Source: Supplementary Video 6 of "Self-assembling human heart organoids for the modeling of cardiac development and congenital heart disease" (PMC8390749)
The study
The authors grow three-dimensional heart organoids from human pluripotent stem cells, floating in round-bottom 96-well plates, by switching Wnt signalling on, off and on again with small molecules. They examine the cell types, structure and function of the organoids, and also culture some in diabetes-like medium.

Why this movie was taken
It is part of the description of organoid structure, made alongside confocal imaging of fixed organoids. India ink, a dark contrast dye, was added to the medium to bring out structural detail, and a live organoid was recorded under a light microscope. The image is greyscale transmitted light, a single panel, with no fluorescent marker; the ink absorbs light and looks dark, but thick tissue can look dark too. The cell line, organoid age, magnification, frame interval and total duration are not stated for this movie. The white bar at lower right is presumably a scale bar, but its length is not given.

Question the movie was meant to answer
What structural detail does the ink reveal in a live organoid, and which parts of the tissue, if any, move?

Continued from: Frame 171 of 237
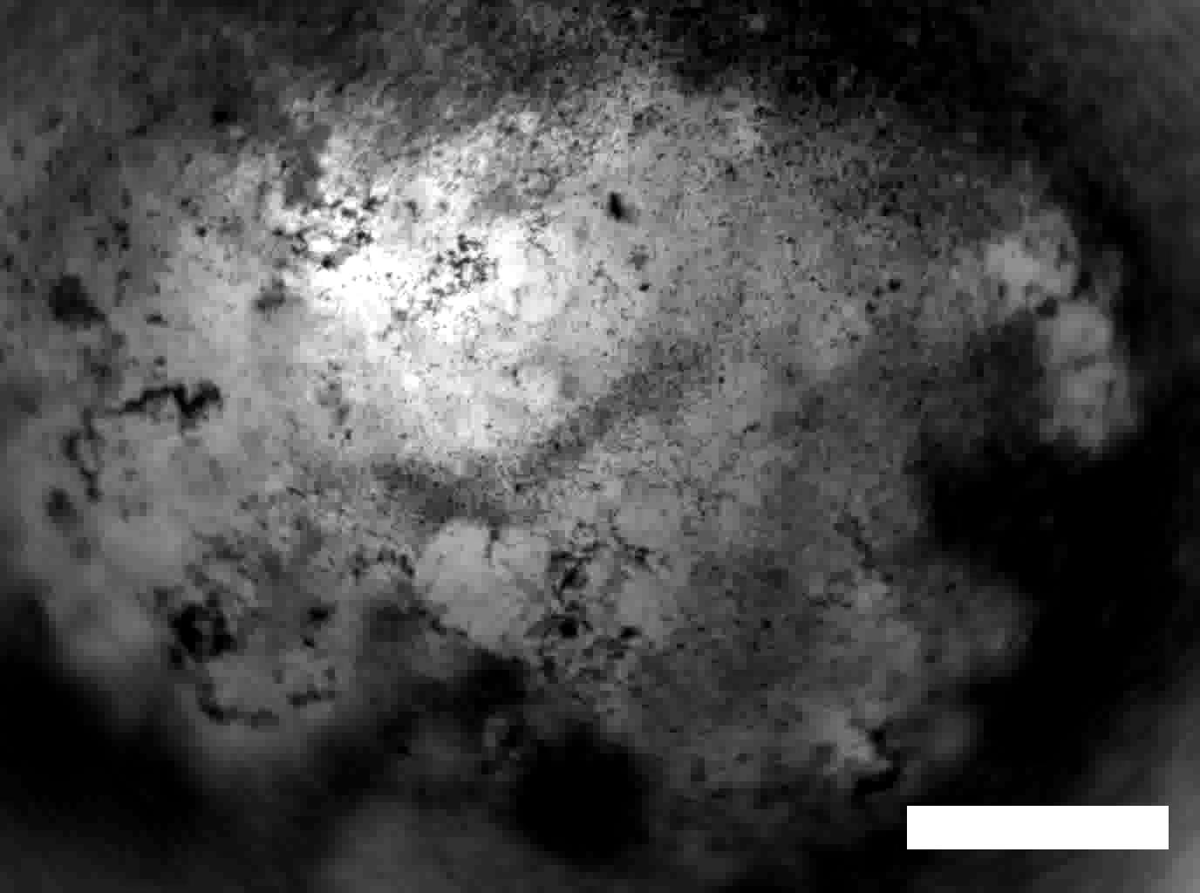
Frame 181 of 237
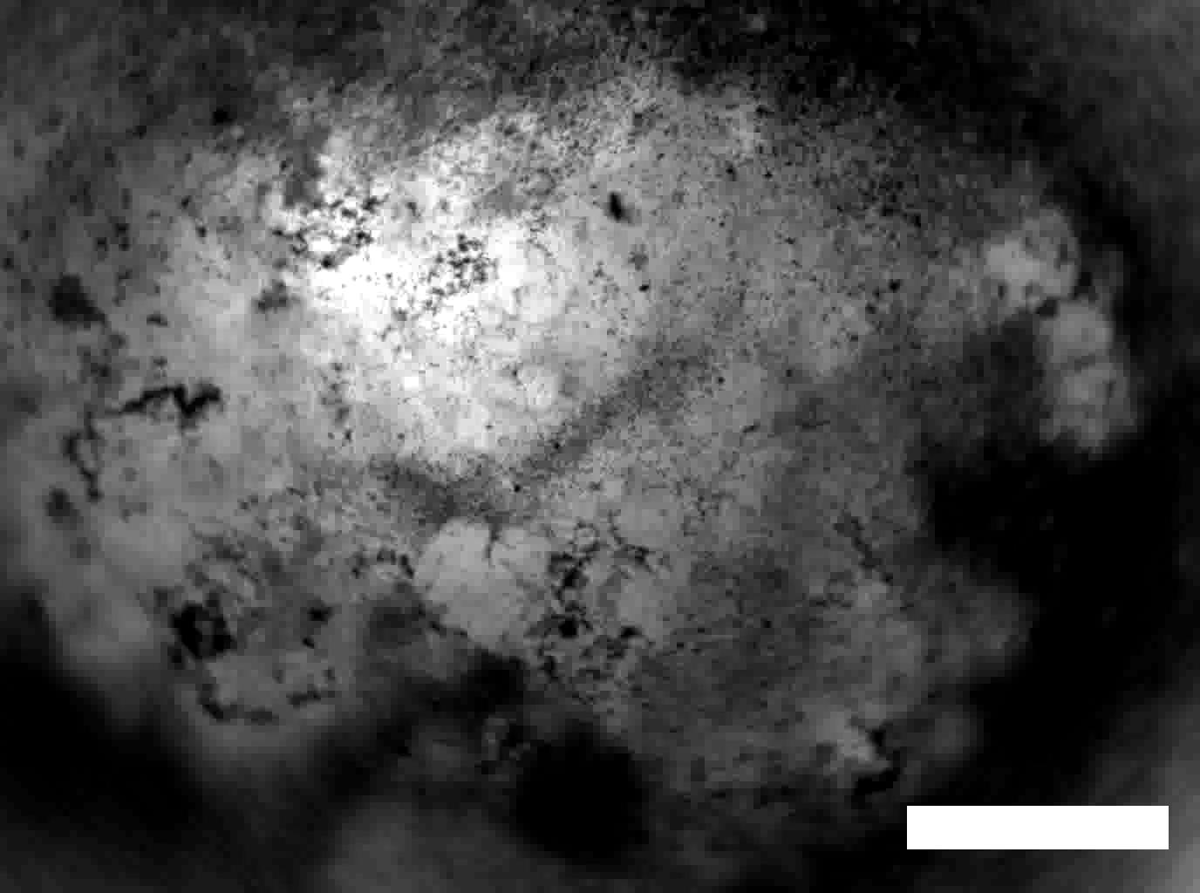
The organoid rests after its sixth beat, with no seventh contraction yet. The elongated speck, the flank's kinked crease and the cleft between the paired lobes keep their positions throughout, and the crease was already sharp at the start, so both in-plane recoil and most of the settling in depth are finished. The abrupt crispening of fine specks and lobe rims in the last frame comes without movement and is probably a compression refresh, not a tissue response.

No separate patch visibly twitches during this pause. Poorly coupled cardiomyocyte groups would be expected to fire at their own times, so the shared stillness fits a muscle network joined by gap junctions, although small or depth-directed twitches could be missed. About 24 to 27 frames have now passed since the sixth beat began, within the earlier gaps, so pacemaker-like cells are probably close to threshold.

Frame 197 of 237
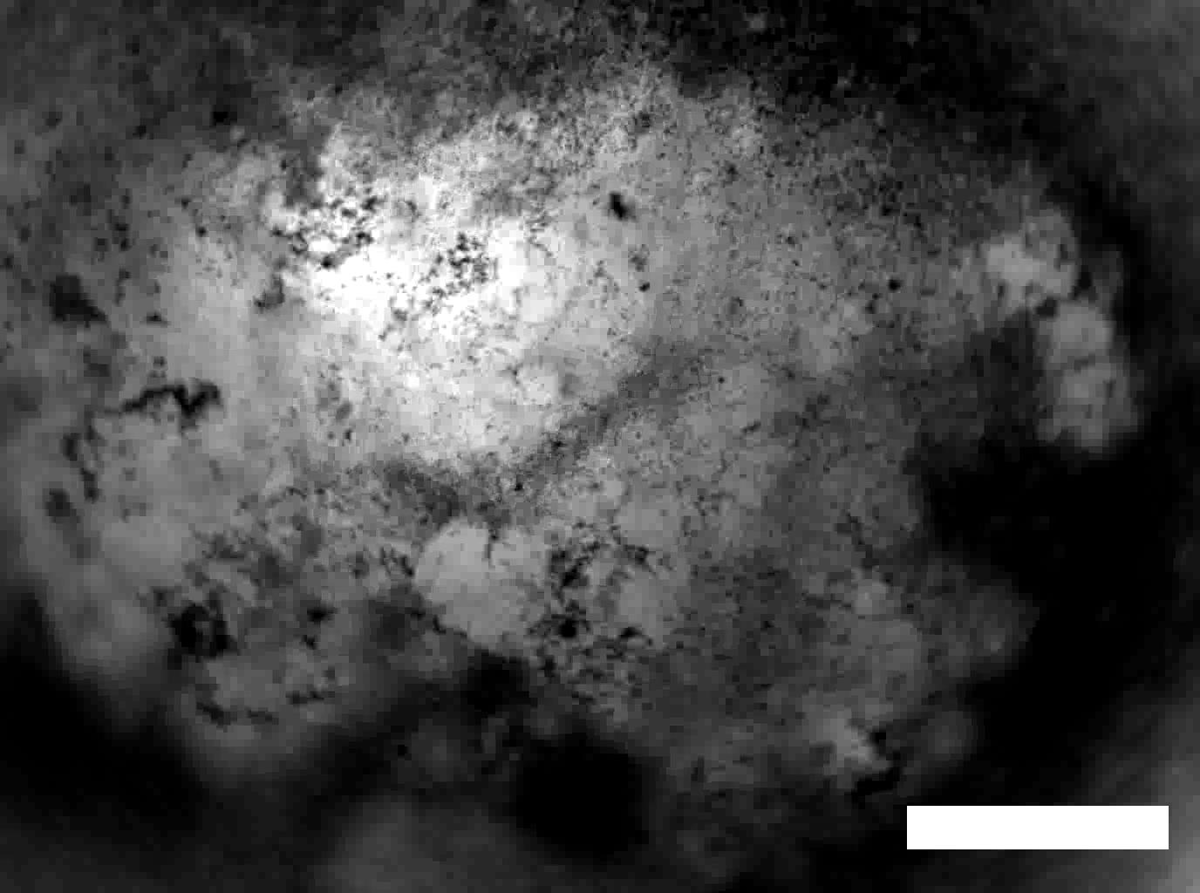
The organoid beats a seventh time, about 27 frames after the sixth, and is resting again by the end. The elongated speck has swung inward by frame 184, is still displaced at 186 and is home by 189, so shortening and recoil run their usual course. After seven beats neither the reach nor the recovery has weakened: the dense margin beside the outlying lobes still closes in by about 8% of the scale bar, as in the first beat. This is expected if each pacemaker discharge triggers a similar all-or-none excitation of the coupled cardiomyocytes, and it suggests that ink and illumination are not impairing them over this short record.

A pale oval body beside the upper ink clusters stands out crisply at 184 and 186, then fades during recoil. It probably lies at another depth and is carried into focus as the wall flexes, rather than newly formed or filling. The flank crease actually recoils before the speck and slightly past its resting place; its sharpness and the lower chain's position recover later, repeating the slow passive settling.

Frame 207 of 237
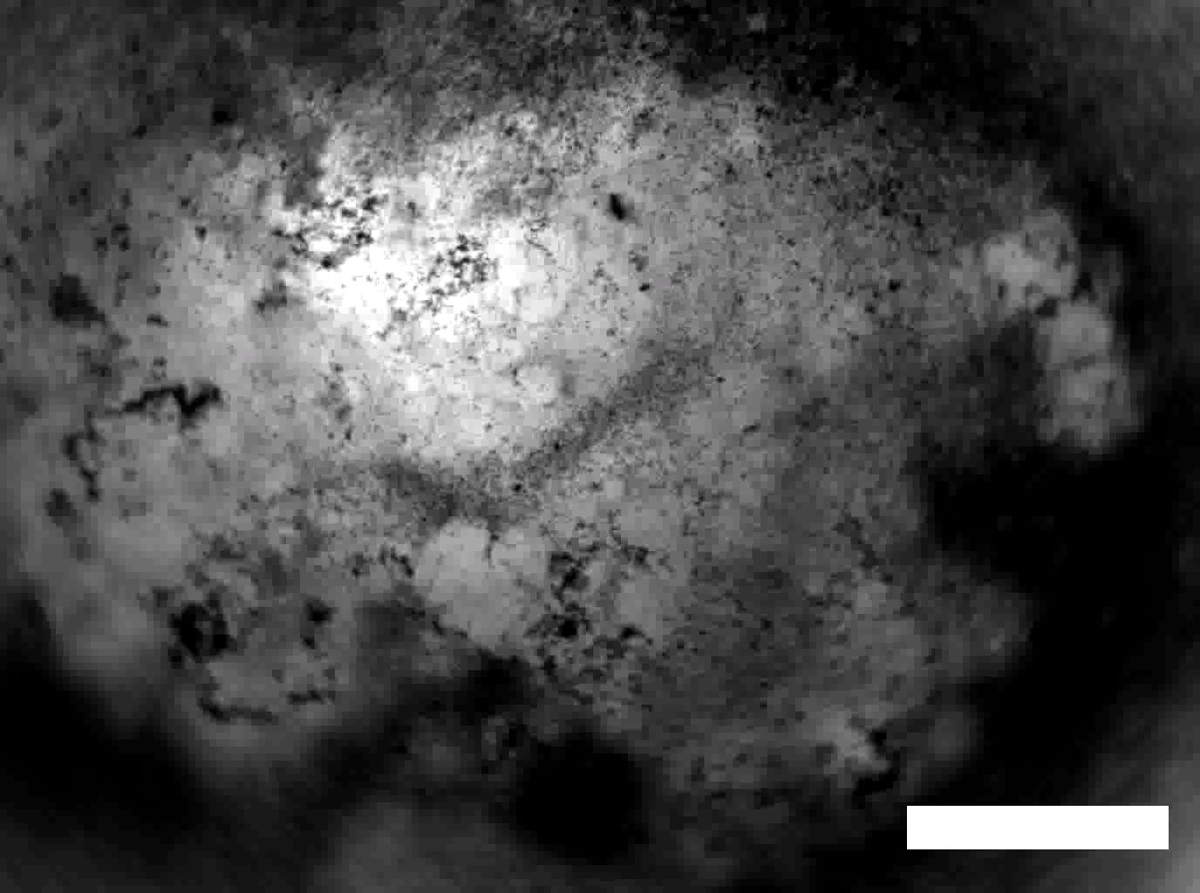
The organoid rests after its seventh beat, with no eighth contraction yet. The elongated speck, the central ink clusters, the kinked flank crease and the cleft between the paired lobes nearly hold their positions, so recoil is over apart from a faint creep. The chain on the lower flank gains slight definition early on, consistent with the last passive settling. About 23 to 26 frames have passed since the seventh beat began, so the next is probably close if the pacemaker keeps its rhythm.

Specks and lobe rims crispen abruptly partway through without moving, which is probably a compression refresh. It nevertheless reveals smooth, pale rounded bodies near the central ink clusters while the muscle is at rest. They are therefore lasting parts of the tissue, not shapes created by contraction. Their clean faces still fit intact cell layers excluding carbon, but cannot show whether they are hollow.

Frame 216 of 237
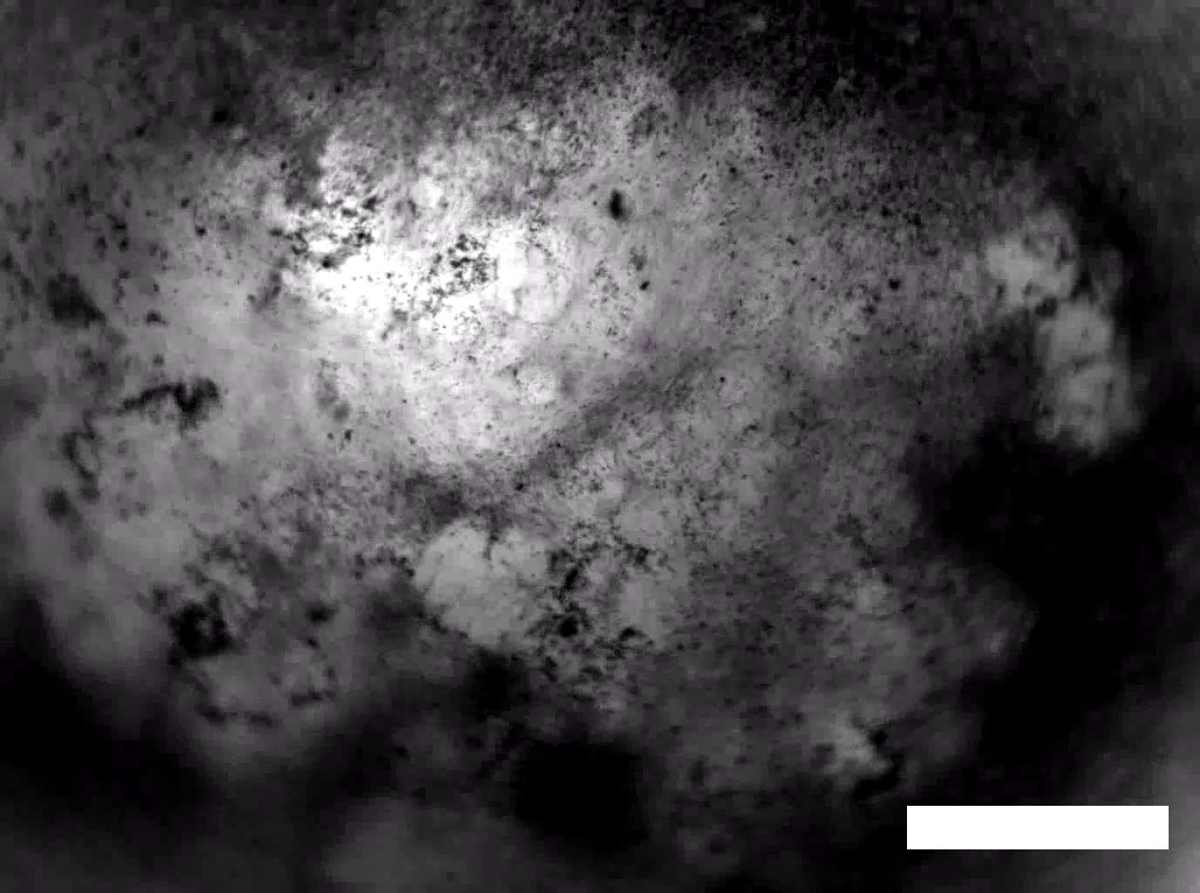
The organoid beats an eighth time, and this interval brackets the onset closely: the elongated speck is still at rest at frame 211, has swung inward by 213 and is essentially home by 215. Shortening and recoil of the tissue carrying the speck therefore take about four frames. The dense margin beside the outlying lobes takes longer, with about a third of its inward movement still to recover at frame 216. The gap from the seventh beat is about 28 frames against 27 for the two before, so this fits a steady spontaneous pacemaker and is not evidence of slowing.

Relaxation is again staggered. The flank's kinked crease and lower chain have already recoiled past their resting places but remain blurred, and specks beside the thin region have merged into a soft dark oval, while a pale round body above the central ink clusters and the small round lobe stay crisp. These changes appear with the twitch, which favours real flexing over compression alone. Muscle near the speck has presumably lost most of its force, while the margin either relaxes later or is held back by viscous tissue.

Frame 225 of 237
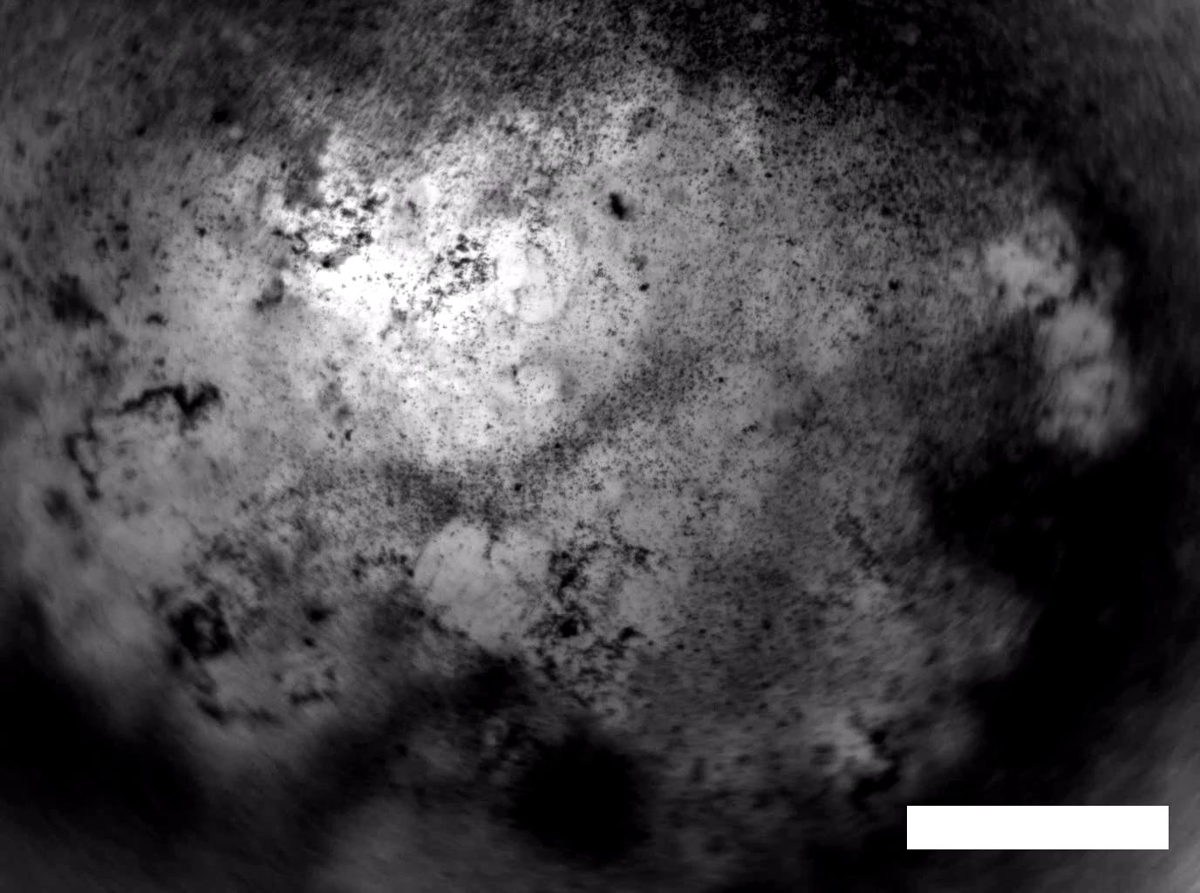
The organoid finishes relaxing after its eighth beat, with no ninth contraction yet. The elongated speck and central ink clusters hold their spacing, but the dense margin beside the outlying lobes still travels outward by about 2 to 3% of the scale bar, the last third of its stroke. On the flank the crease and lower chain creep back toward each other, the crease sharpening into a continuous line, while the pale body above the central ink clusters softens. The soft dark oval beside the thin region resolves back into separate carbon specks.

Fine stippling across the whole tissue crispens abruptly near frame 221, probably a compression refresh, which exaggerates the apparent recovery. The pale body was already fading and the crease sharpening before then, however, so passive return of the flexed wall remains the better explanation for those changes. Myosin force has presumably decayed, leaving viscous cells and matrix to settle.

Only about 12 to 14 frames have passed since this beat began, roughly half the usual cycle, so the stillness of the speck is expected and indicates no missed pacemaker discharge.

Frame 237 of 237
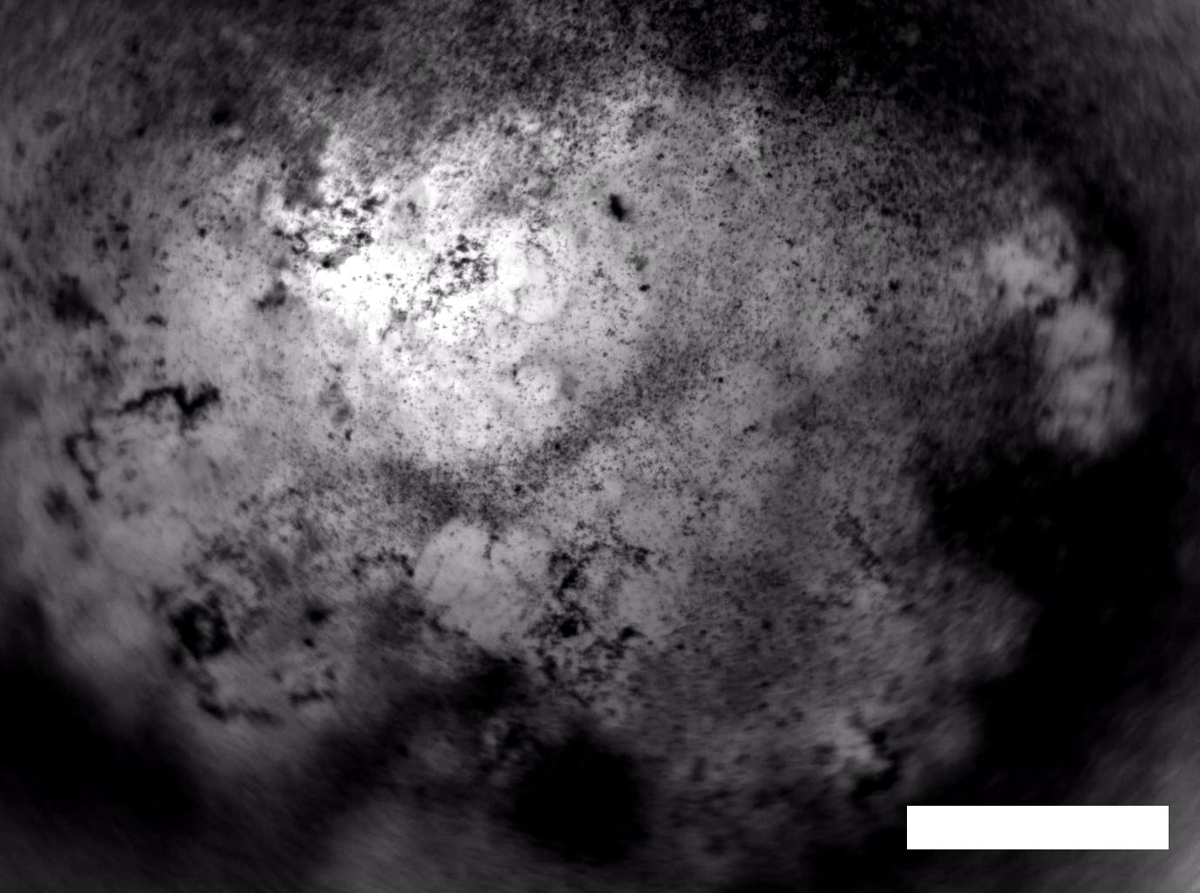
The organoid rests through the final interval, with no ninth contraction. The elongated speck, the kinked flank crease, the small pale lobe in the thin region and the cleft between the paired lobes nearly hold their positions, and the lower flank's ink chain creeps by under 1% of the scale bar, so only a faint tail of recoil remains. The recording stops about 24 to 26 frames after the eighth beat began, just short of the usual 27 to 28, so the absence of another beat does not suggest that the pacemaker has failed.

Over the whole record, the ink marks creases, clefts and pale rounded bodies, and its deposits return to nearly the same places after eight beats. Cardiomyocytes probably contract in a regular rhythm over a wide area: the thin region's edge and the dense margins move inward, and marks on the flank draw together. The outlying lobes barely move sideways. Which cells pull, whether the rounded bodies are hollow and the true beating rate remain unknown.

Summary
The organoid contains cardiomyocytes that contract without nerves or any visible stimulus. Presumably a pacemaker-like group depolarises spontaneously, gap junctions spread the excitation, and calcium-triggered actin-myosin force shortens the tissue; a 2022 review noted that conduction cells had not yet been identified in heart organoids (PMC9145739). Eight beats occur, starting near frames 21, 48, 76, 102, 130, 157, 184 and 212. The gaps are 27 to 28 frames (mean 27.3), and neither reach nor shape weakens. That period places an earlier beat just before the recording, which explains the settling in frames 1 to 15.

Each beat deforms much of the tissue. The dense margin beside the outlying lobes closes in by about 8% of the scale bar, the elongated speck by about 6%, and on the flank the kinked crease and lower ink chain move about 2.5% and 5%, toward each other. The flank and thin region lead; the dense margins follow by about 0.7 frame and relax about two frames later. The flank and the speck recoil slightly past rest, then creep back through much of the pause. The slow tail is therefore partly sideways, although sharpness changes suggest movement in depth too.

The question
The movie answers this partly. Ink reveals surface detail: fine stippling, kinked and looped creases on the flank, the cleft between paired lobes, and smooth, pale, rounded bodies (clear in frames 63, 124, 181 and 237). These bodies do not visibly fill with carbon, but whether they are hollow remains unknown, and thick tissue cannot be separated from pooled ink.

The answer on movement is clearer. The thin region's edge, the dense margins and the flank all move with every beat (for example frames 22, 131, 185 and 213). The paired lobes shift under 1% of the scale bar and the outlying lobes under 0.5%. Without a muscle marker, active pulling cannot be separated from passive dragging.

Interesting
First, beat gaps vary by only about a frame, no patch visibly twitches between beats, and the flank leads the dense margins by a similar fraction of a frame in all eight. This could be one dominant pacemaker with excitation spreading through a coupled network, or one contracting region dragging slower tissue. In other cardiac organoids conduction averaged about 5 cm/s (PMC11838751), but without frame interval or scale the lag cannot be compared. I am confident of the regularity and the order, less so of the cause. Calcium or voltage imaging could locate the origin, and partial gap-junction block should lengthen the lag or desynchronise the tissue.

Second, contraction is abrupt, but recovery is staggered and overshoots at the flank and the speck. Margins that relax later may stretch tissue that has already let go, with viscous cells and matrix then creeping back; slow calcium removal in some regions could also contribute, and a change of focus could mimic part of the small overshoot. The asymmetry is clear; its cause is uncertain. Simultaneous calcium and motion imaging would separate these: a tail outlasting calcium decline would favour passive mechanics, especially if softening the matrix changed it.

Third, the strain is uneven: the outlying lobes are nearly still beside a dense margin that moves most. The lobes could be non-muscle tissue, such as epicardial or endothelial-lined structures, or muscle contracting along the viewing axis. I am confident of the difference, unsure of identity. Volumetric live imaging, then troponin and lineage staining of the same organoid, would test this.

